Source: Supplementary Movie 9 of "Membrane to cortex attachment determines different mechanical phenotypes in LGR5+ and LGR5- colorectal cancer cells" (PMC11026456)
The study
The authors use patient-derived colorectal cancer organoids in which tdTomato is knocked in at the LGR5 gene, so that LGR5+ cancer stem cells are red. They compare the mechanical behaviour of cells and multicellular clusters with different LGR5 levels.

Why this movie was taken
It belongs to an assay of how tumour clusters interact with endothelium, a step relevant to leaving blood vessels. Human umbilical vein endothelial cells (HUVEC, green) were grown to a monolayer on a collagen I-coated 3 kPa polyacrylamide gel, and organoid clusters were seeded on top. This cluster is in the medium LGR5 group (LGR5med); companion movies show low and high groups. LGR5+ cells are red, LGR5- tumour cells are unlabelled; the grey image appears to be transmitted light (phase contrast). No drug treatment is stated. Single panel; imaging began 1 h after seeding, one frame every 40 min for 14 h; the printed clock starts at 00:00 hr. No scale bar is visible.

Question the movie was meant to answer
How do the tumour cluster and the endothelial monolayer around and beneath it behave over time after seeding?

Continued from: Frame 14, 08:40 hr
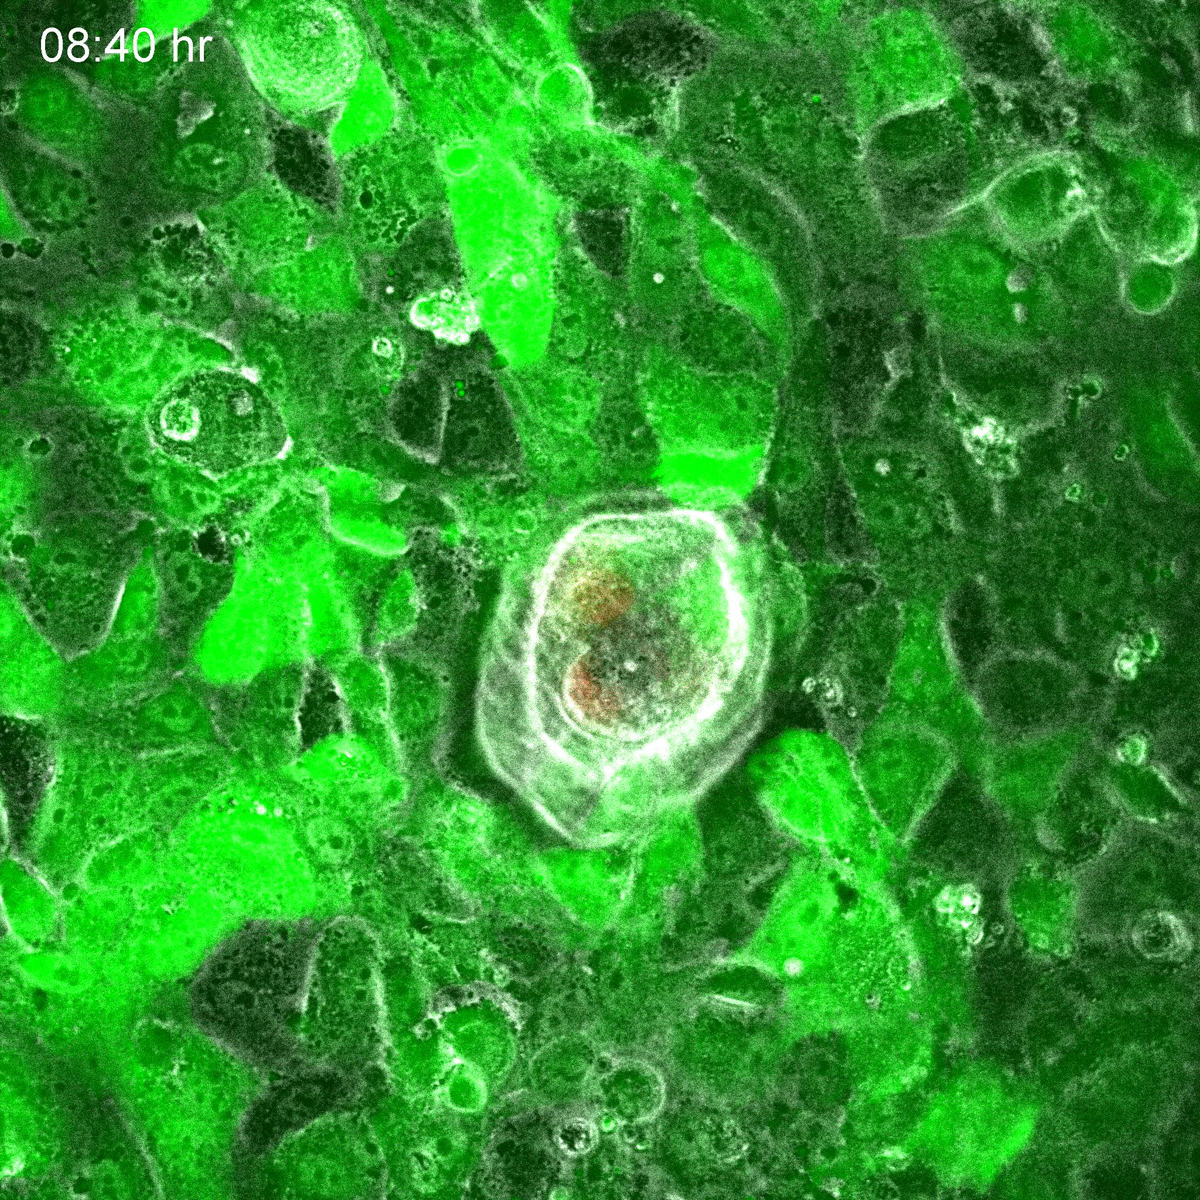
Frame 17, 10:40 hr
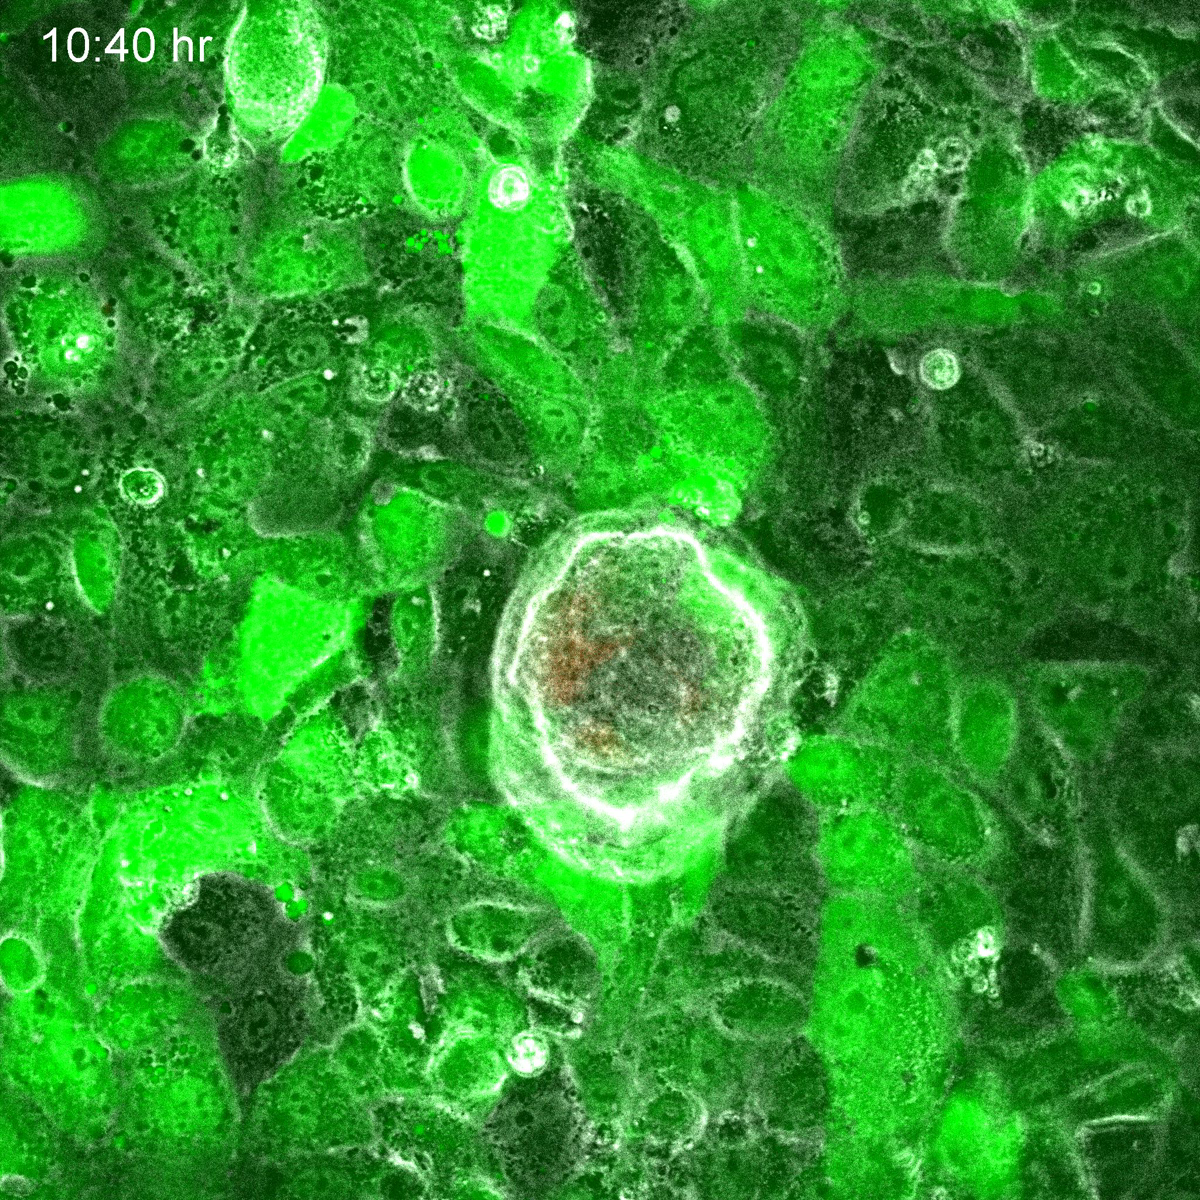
The cluster stops travelling and settles over the opening beneath it, which continues to widen. From 09:20 to 10:40 its centre moves far less than in the earlier hours, and the area without HUVEC signal stays under the core, growing from about a fifth to a quarter of it. Cells that have reached the gel through the sheet would give the cluster firmer anchorage than endothelial contacts alone, although no adhesion marker shows this.

The thick core extends back over the trailing skirt, becoming about a fifth larger by 10:40 and nearly filling the footprint, which grows much less. Cells within the dome are probably flattening and redistributing while cohesion holds the margin. The LGR5-tdTomato patches merge and split into one broad, irregular patch with smaller ones around the opening, favouring internal cell rearrangement over simple rotation.

The endothelium remains closely applied at the edge. HUVEC signal strengthens within the skirt from 10:00, with tapered HUVECs reaching out from its base, so the skirt probably combines thin tumour cells with HUVECs curved or tucked beneath. HUVEC signal also persists under one flank of the core, while the bright band formerly ahead spreads but keeps contact. The opening is therefore bordered by endothelium, with no broad gap outside the cluster.

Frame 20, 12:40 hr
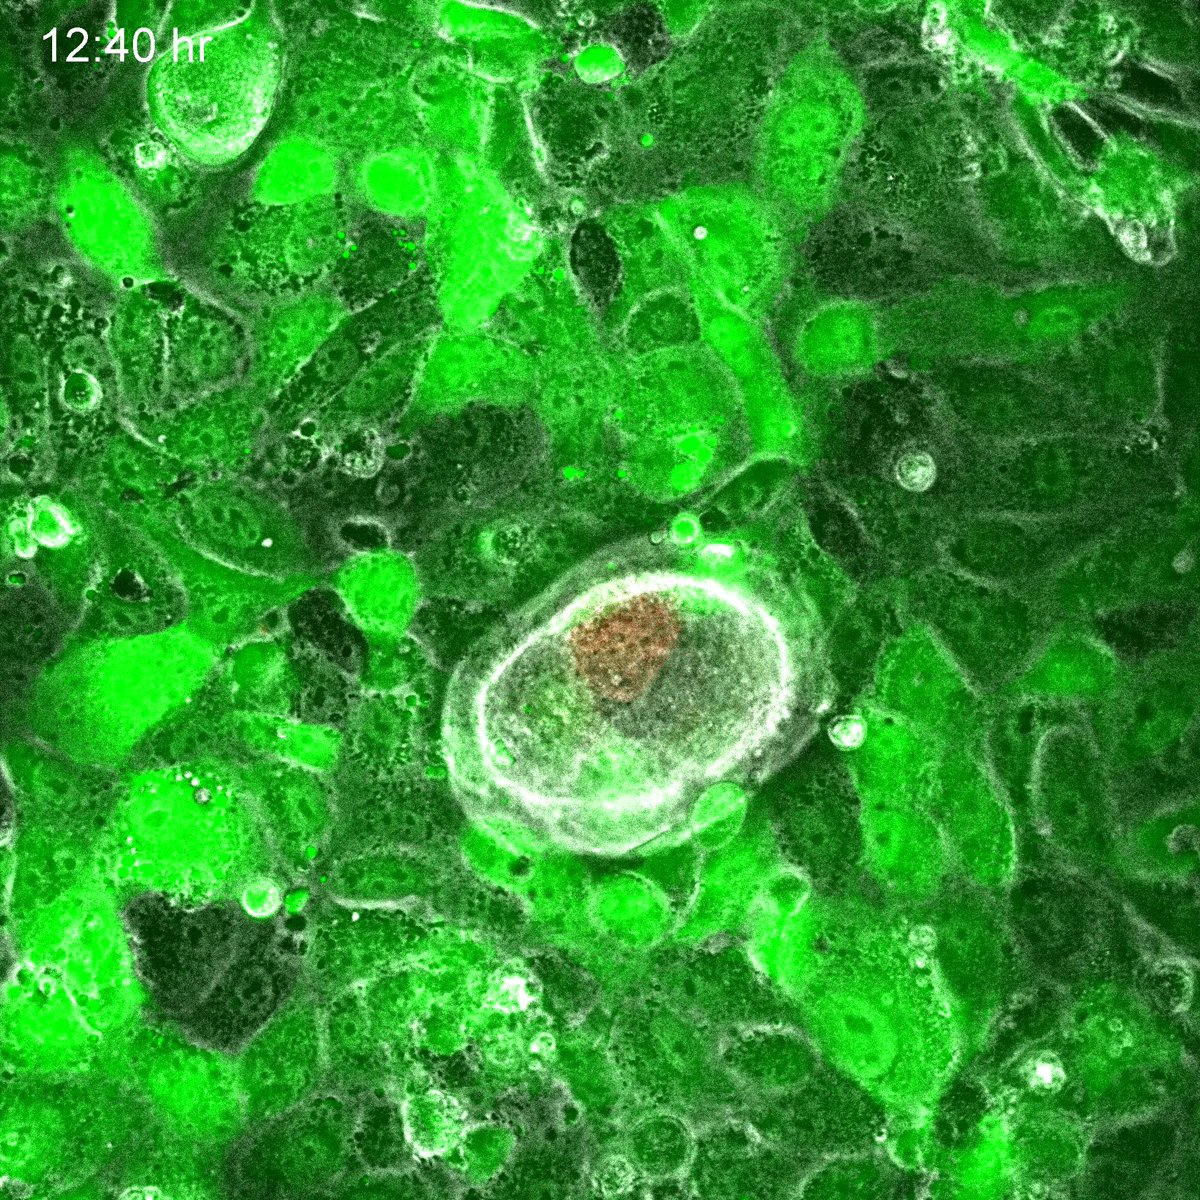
The cluster reshapes above an endothelial opening that persists but does not widen. From 11:20 to 12:40 the area beneath the core without HUVEC signal stays near a quarter of it and remains central, bordered by HUVECs. The push of tumour cells into the sheet and the hold of endothelial junctions and matrix contacts may be roughly balanced here, though neither force is measured.

The core lengthens into a smooth oval lying obliquely to its earlier long axis, with only a modest gain in area and an unchanged footprint. That favours whole-cluster deformation and cell redistribution over outward spreading. The lopsided skirt becomes a more even rim, as would happen if thin margin cells were drawn back under cortical tension or the core slid over them.

LGR5-tdTomato gathers from scattered patches into one compact, sharply edged patch that by 12:40 overlies about half of the opening. LGR5+ cells have probably come together or rotated into the basal plane; new expression is not needed to explain it.

HUVEC contacts keep turning over. The tapered cells at the base become compact and a rounded cell overlaps the rim, while HUVEC signal over the opposite flank shrinks by 12:40. A bright HUVEC farther out moves away, and distant cells draw into strands, so monolayer remodelling is not confined to tumour contact.

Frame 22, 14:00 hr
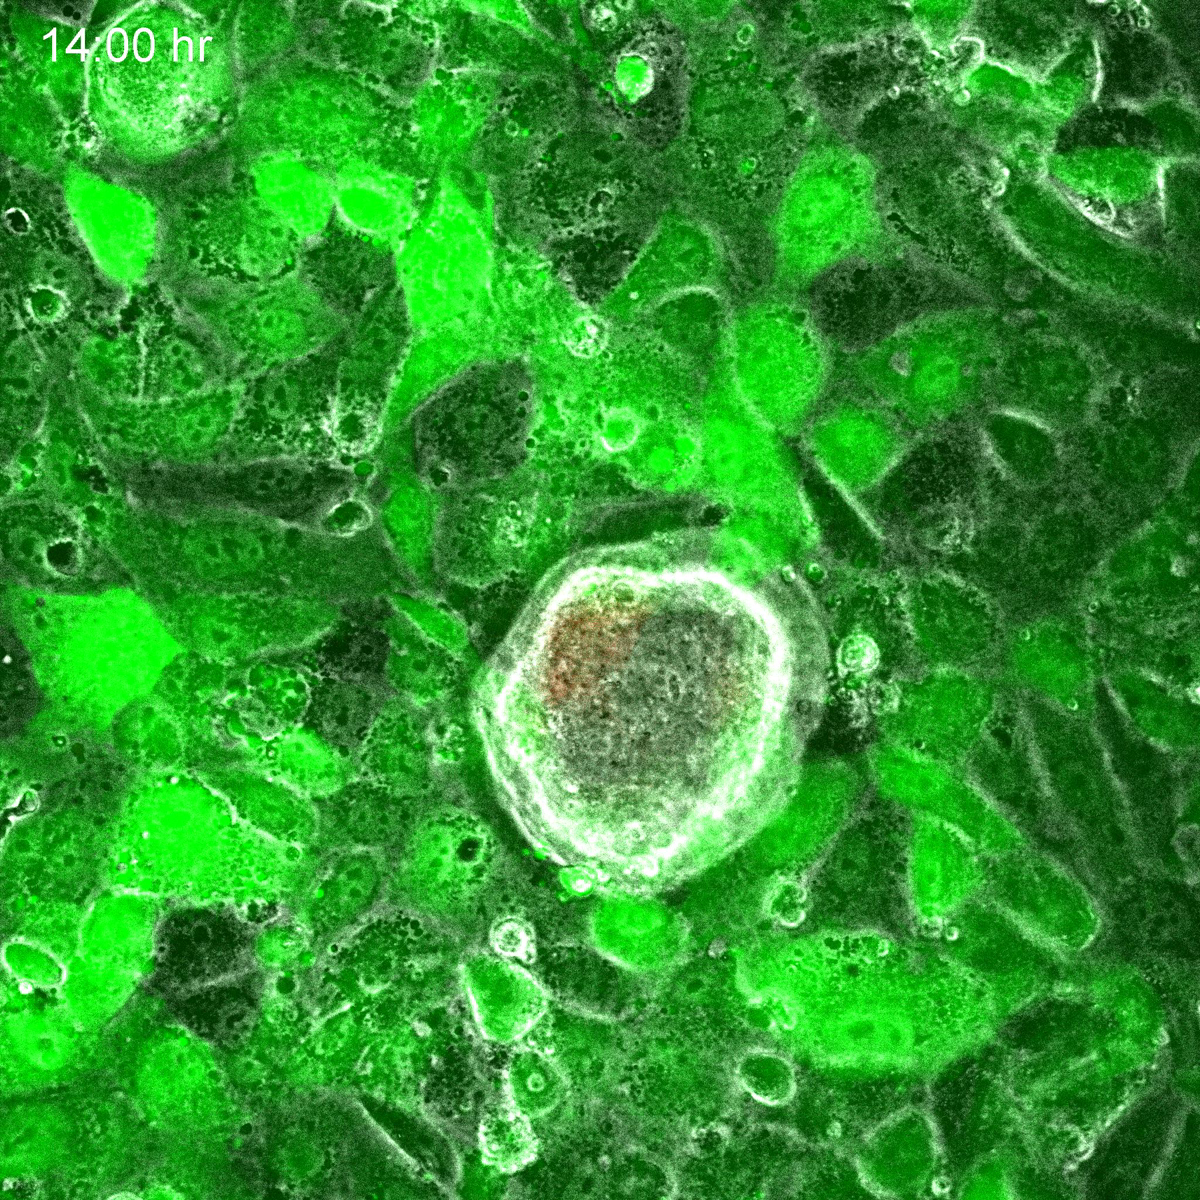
The cluster ends the movie cohesive and seated over a widening opening in the endothelium. The central area without HUVEC signal grows at 13:20 and by 14:00 is about twice its 12:40 size, covering some two-fifths of the core; HUVEC signal under the cluster is now confined largely to its edge. Tumour cells have probably displaced the endothelium sideways and taken its place on the gel, while the surrounding HUVECs stay pressed against the cluster. The view cannot show whether any very thin or unlabelled endothelial cell remains below.

By 13:20 the oval core has swung toward a steeper axis and the LGR5-tdTomato patch shifts in the same rotational sense, so part of this is whole-cluster rotation. By 14:00 the core is broader and blunter, larger by about 15% within a similar footprint, which fits flattening as the base widens. The tdTomato patch is paler, less sharply edged and closer to the margin, with a faint second patch opposite, so internal rearrangement or focus also contributes.

Endothelial contacts at the rim keep being exchanged. A long, bright HUVEC reaches the cluster by 13:20, and its signal overlaps the rim by 14:00, as if tucked under or gripping it. The rounded cell that overlapped the opposite rim is no longer recognizable. Only small dark clefts flank the base, so the breach stays hidden under the cluster.

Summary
The outcome depends on tumour cohesion and cortical tension competing with adhesion to HUVECs and matrix, while endothelial junctions hold the sheet together. At 00:00 the cluster is a compact dome with a side lobe. It becomes irregular and puts out a thin margin by 02:00, then draws in its lobe by 02:40, with HUVECs curving along its rim by 04:00. It rounds further by 06:00 and broadens by 07:20. Throughout this first phase it wanders over the sheet, and HUVECs can be made out beneath it; one HUVEC-poor patch under a flank (02:40 to 04:00) closes again.

At 08:00 a second phase begins. A HUVEC-free area appears under the core, LGR5-tdTomato snaps from a diffuse glow into sharp patches, and the cluster pivots around that spot by 08:40. The area reaches about a quarter of the core by 10:40, holds until 12:40, then grows to about two-fifths by 14:00. Meanwhile the cluster travels much less. Over the whole movie the core's projected area roughly doubles and the footprint grows by about a third, so flattening is likely, though proliferation could contribute. No tumour cell leaves as a separate cell.

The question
The movie answers this largely. Around the cluster, HUVECs remain closely applied and swap contacts, leaving only small, changing gaps. Beneath it, the sheet looks continuous until 07:20 and then probably opens from 08:00. Focus is an unlikely cause, because HUVECs bordering the dark area stay in view and tumour cells become sharper, not blurrier, as it appears. The companion movies fit a graded behaviour: under the LGR5high cluster a HUVEC-free area expands to fill most of its base, whereas the LGR5low cluster roams over persistent HUVEC signal and is gone from the field by 09:20. One cluster per group, without a side view, cannot establish full crossing or an LGR5 effect.

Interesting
First, the opening forms under the core while the outer sheet stays closed around it. Tumour cells may insert into the sheet and widen the space as they flatten, as melanoma cells do in endothelial monolayers on polyacrylamide gels [PMC4266671], or push the layer aside, as spheroids do with mesothelium [PMC12110144]. Confidence in the signal loss is high, in clearing moderate to high; a very dim HUVEC is the alternative. Confocal side views with VE-cadherin staining would test it.

Second, the opening stays nearly fixed while the cluster pivots around it, and the cluster's wandering then slows. Basal contact with collagen may anchor it. Confidence in the slowing is high, in anchorage low to moderate. Traction measurements and integrin blocking would test it.

Third, LGR5-tdTomato fades to a minimum at 04:00, then recovers to about its early level by 13:20, with its brightest patch over the opening when it first appears. LGR5+ cells probably move into the basal plane, which bleaching or loss of expression alone cannot explain. Confidence is high for the recovery, moderate for descent. Nuclear labels and three-dimensional tracking would separate descent, rotation and cell rearrangement.

